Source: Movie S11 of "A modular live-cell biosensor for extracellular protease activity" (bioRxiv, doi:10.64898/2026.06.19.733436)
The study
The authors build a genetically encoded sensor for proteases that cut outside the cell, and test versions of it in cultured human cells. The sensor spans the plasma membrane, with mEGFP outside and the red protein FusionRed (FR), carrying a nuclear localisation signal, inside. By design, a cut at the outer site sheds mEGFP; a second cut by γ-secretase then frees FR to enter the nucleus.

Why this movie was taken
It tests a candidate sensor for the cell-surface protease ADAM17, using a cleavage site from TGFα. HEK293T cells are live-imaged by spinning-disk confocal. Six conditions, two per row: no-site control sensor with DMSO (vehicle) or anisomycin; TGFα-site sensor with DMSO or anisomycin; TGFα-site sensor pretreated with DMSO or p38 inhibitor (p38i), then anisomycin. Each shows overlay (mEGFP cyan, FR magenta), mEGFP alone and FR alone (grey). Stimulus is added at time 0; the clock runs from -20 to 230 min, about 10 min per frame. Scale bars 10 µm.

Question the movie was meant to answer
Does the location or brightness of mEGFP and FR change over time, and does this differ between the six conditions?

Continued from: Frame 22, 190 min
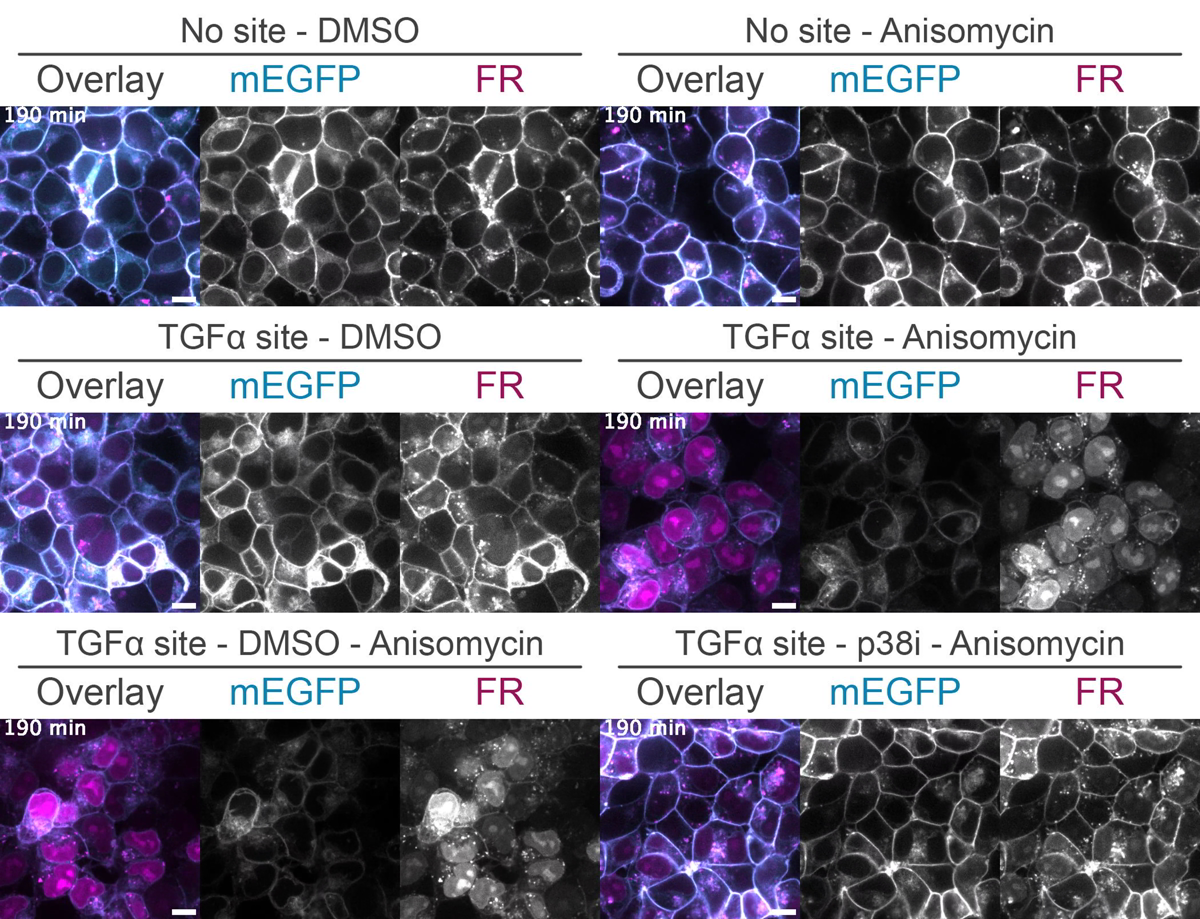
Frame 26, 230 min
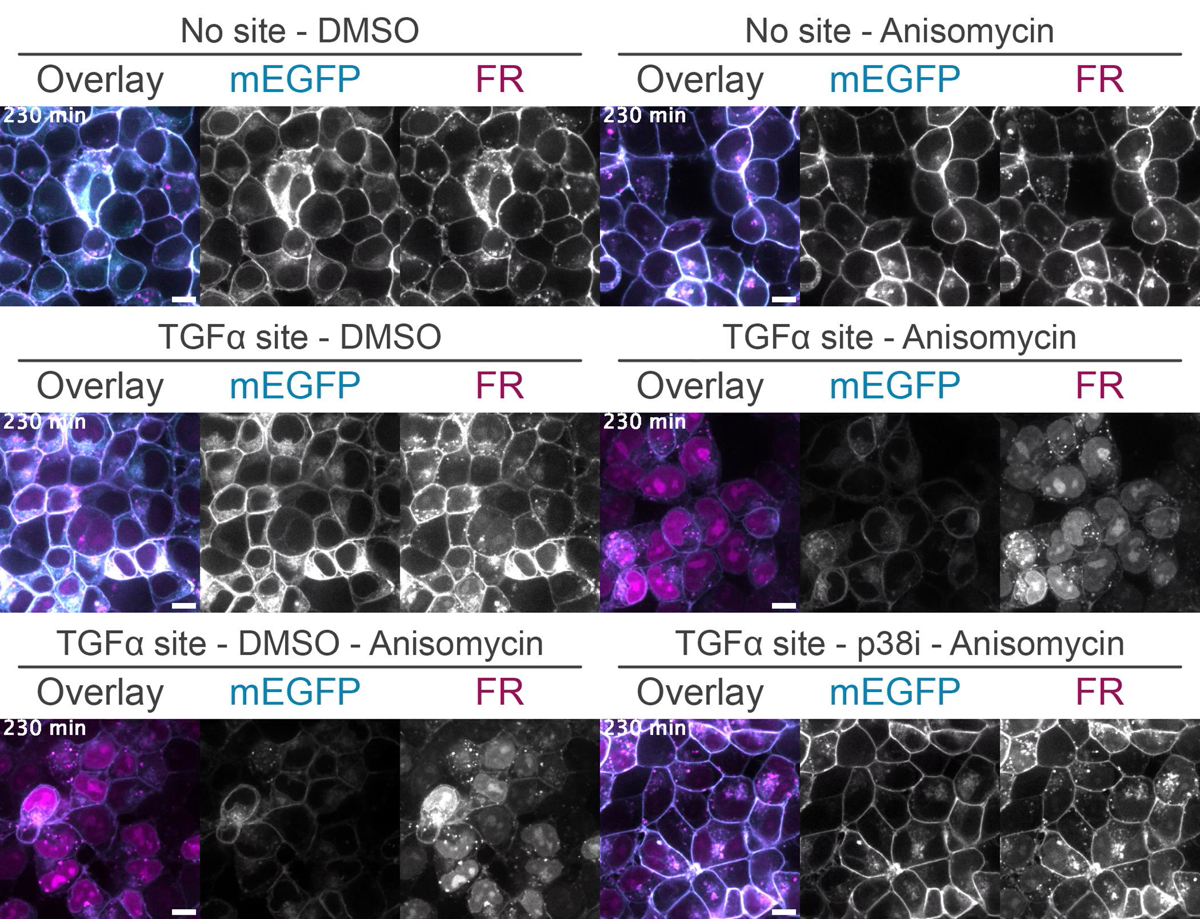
The stimulated TGFα-site cells show no recovery of sensor by 230 min. In both anisomycin conditions without p38i, mEGFP drifts down to about a quarter of its starting level, and FR stays in nuclei and probable nucleoli but has dimmed by roughly a quarter or more from its peak, consistent with slow FR loss once new release has nearly ended. The brightest high expressor loses some of its perinuclear mEGFP haze, suggesting that its reserve is still draining, although its change of shape could contribute. Several cells keep thin borders carrying both markers, so a little intact sensor survives at the surface. The missing recovery fits blocked synthesis and cannot tell whether the protease remains active.

Cells with p38i still keep surface sensor and only faint nuclear FR, slightly above its start in some nuclei. Several contain perinuclear clusters carrying FR and visible mEGFP, probably intact sensor in endosomes or Golgi; internalisation alone therefore does not produce the strong nuclear signal. Border FR relative to mEGFP has risen in these cells and in no-site cells given anisomycin. This would fit an ageing sensor pool if FR matures more slowly than mEGFP. No-site nuclei stay dark. TGFα-site cells in DMSO end with more sensor on their borders than they began with and modest nuclear FR. Together, the conditions support site-dependent, largely p38-dependent shedding. ADAM17 is the likely protease, but identifying it here would need selective inhibition or knockout.

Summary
The sensor turns cutting at the cell surface into nuclear FR: an outer cut sheds mEGFP and, by design, γ-secretase then frees FR. From -20 to 0 min, no-site cells kept both markers on their borders with dark nuclei, while many TGFα-site nuclei already held some FR, suggesting slow basal cutting. After anisomycin, nuclear FR in TGFα-site cells changed little by 10 min, began to climb at about 20-30 min and roughly doubled by 40 min as border mEGFP faded, with some cells lagging. It levelled off after about 60-100 min. Total mEGFP fell to somewhat under 60% of its start at 70 min, a little under half at 110 min and about a quarter at 230 min, probably because stored sensor reached the surface and was cut without replacement. Late loss was slow, and nuclear FR dimmed after about 150 min. No-site cells given anisomycin, and TGFα-site cells pretreated with p38i, kept bright borders while their interiors lost mEGFP. TGFα-site cells in DMSO did not stay at baseline: their border FR rose by well over half and mEGFP by about a fifth, without a nuclear burst.

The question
Yes, for both location and brightness. Only TGFα-site cells given anisomycin without p38i lost most mEGFP and gained strong nuclear FR; DMSO pretreatment did not prevent this. Comparing -20 with 40 min shows the onset, and 110-230 min the continuing mEGFP depletion. Total mEGFP fell to about 25% there, but only to about 75% in no-site cells given anisomycin and 60% with p38i, so blocked synthesis or bleaching explains just part of it. No-site cells kept dark nuclei and bright borders, changing little in DMSO. TGFα-site cells in DMSO gained surface sensor, and p38i prevented most of the response through 230 min. The movie only partly answers the mechanism: it supports site- and largely p38-dependent shedding, but does not identify ADAM17, and one field per condition gives no measure of variability. In a companion movie, the ADAM17 inhibitor TMI blocked most of this sensor's response to PMA, which fits ADAM17 but is a different stimulus.

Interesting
FR gathers in compact bodies inside nuclei, faint in some before stimulus and bright by 40 min. They are probably nucleoli, with the basic localisation signal binding RNA. I am fairly confident; a nucleolar marker and a different localisation signal would test it.

Uncut sensor behaves like a chase under anisomycin. In no-site cells interior mEGFP falls by about a third while border mEGFP stands out as sharply as before; in p38i cells interiors lose nearly half and borders only a little. Perinuclear clusters, many FR-rich, become prominent. This could reflect export followed by endocytosis to lysosomes, where acid dims mEGFP. Confidence is moderate, as cells shift through focus. Surface pulse labelling and neutralising lysosomal pH would test it.

The FR-to-mEGFP ratio on borders rises in every condition with surviving surface sensor except no-site DMSO, where it barely moves. In tandem reporters, a higher slow-to-fast ratio means an older protein pool (PMC4725204). If FR matures more slowly than mEGFP, surface sensor may be ageing: after synthesis stops in anisomycin, and as basal cutting eases in unstimulated TGFα-site cells. Confidence is low; uneven bleaching could contribute. Measuring FR maturation, imaging less often, and blocking basal cutting with TMI from the start would test it.

A little mEGFP resists depletion, as nuclear rims and thin borders carrying both markers at 150-230 min. It could be sensor slow to leave the ER, surface sensor the protease cannot reach, or a sign of declining protease activity. Surface-only antibody labelling, an ER marker, and adding a fresh activator late would separate them.

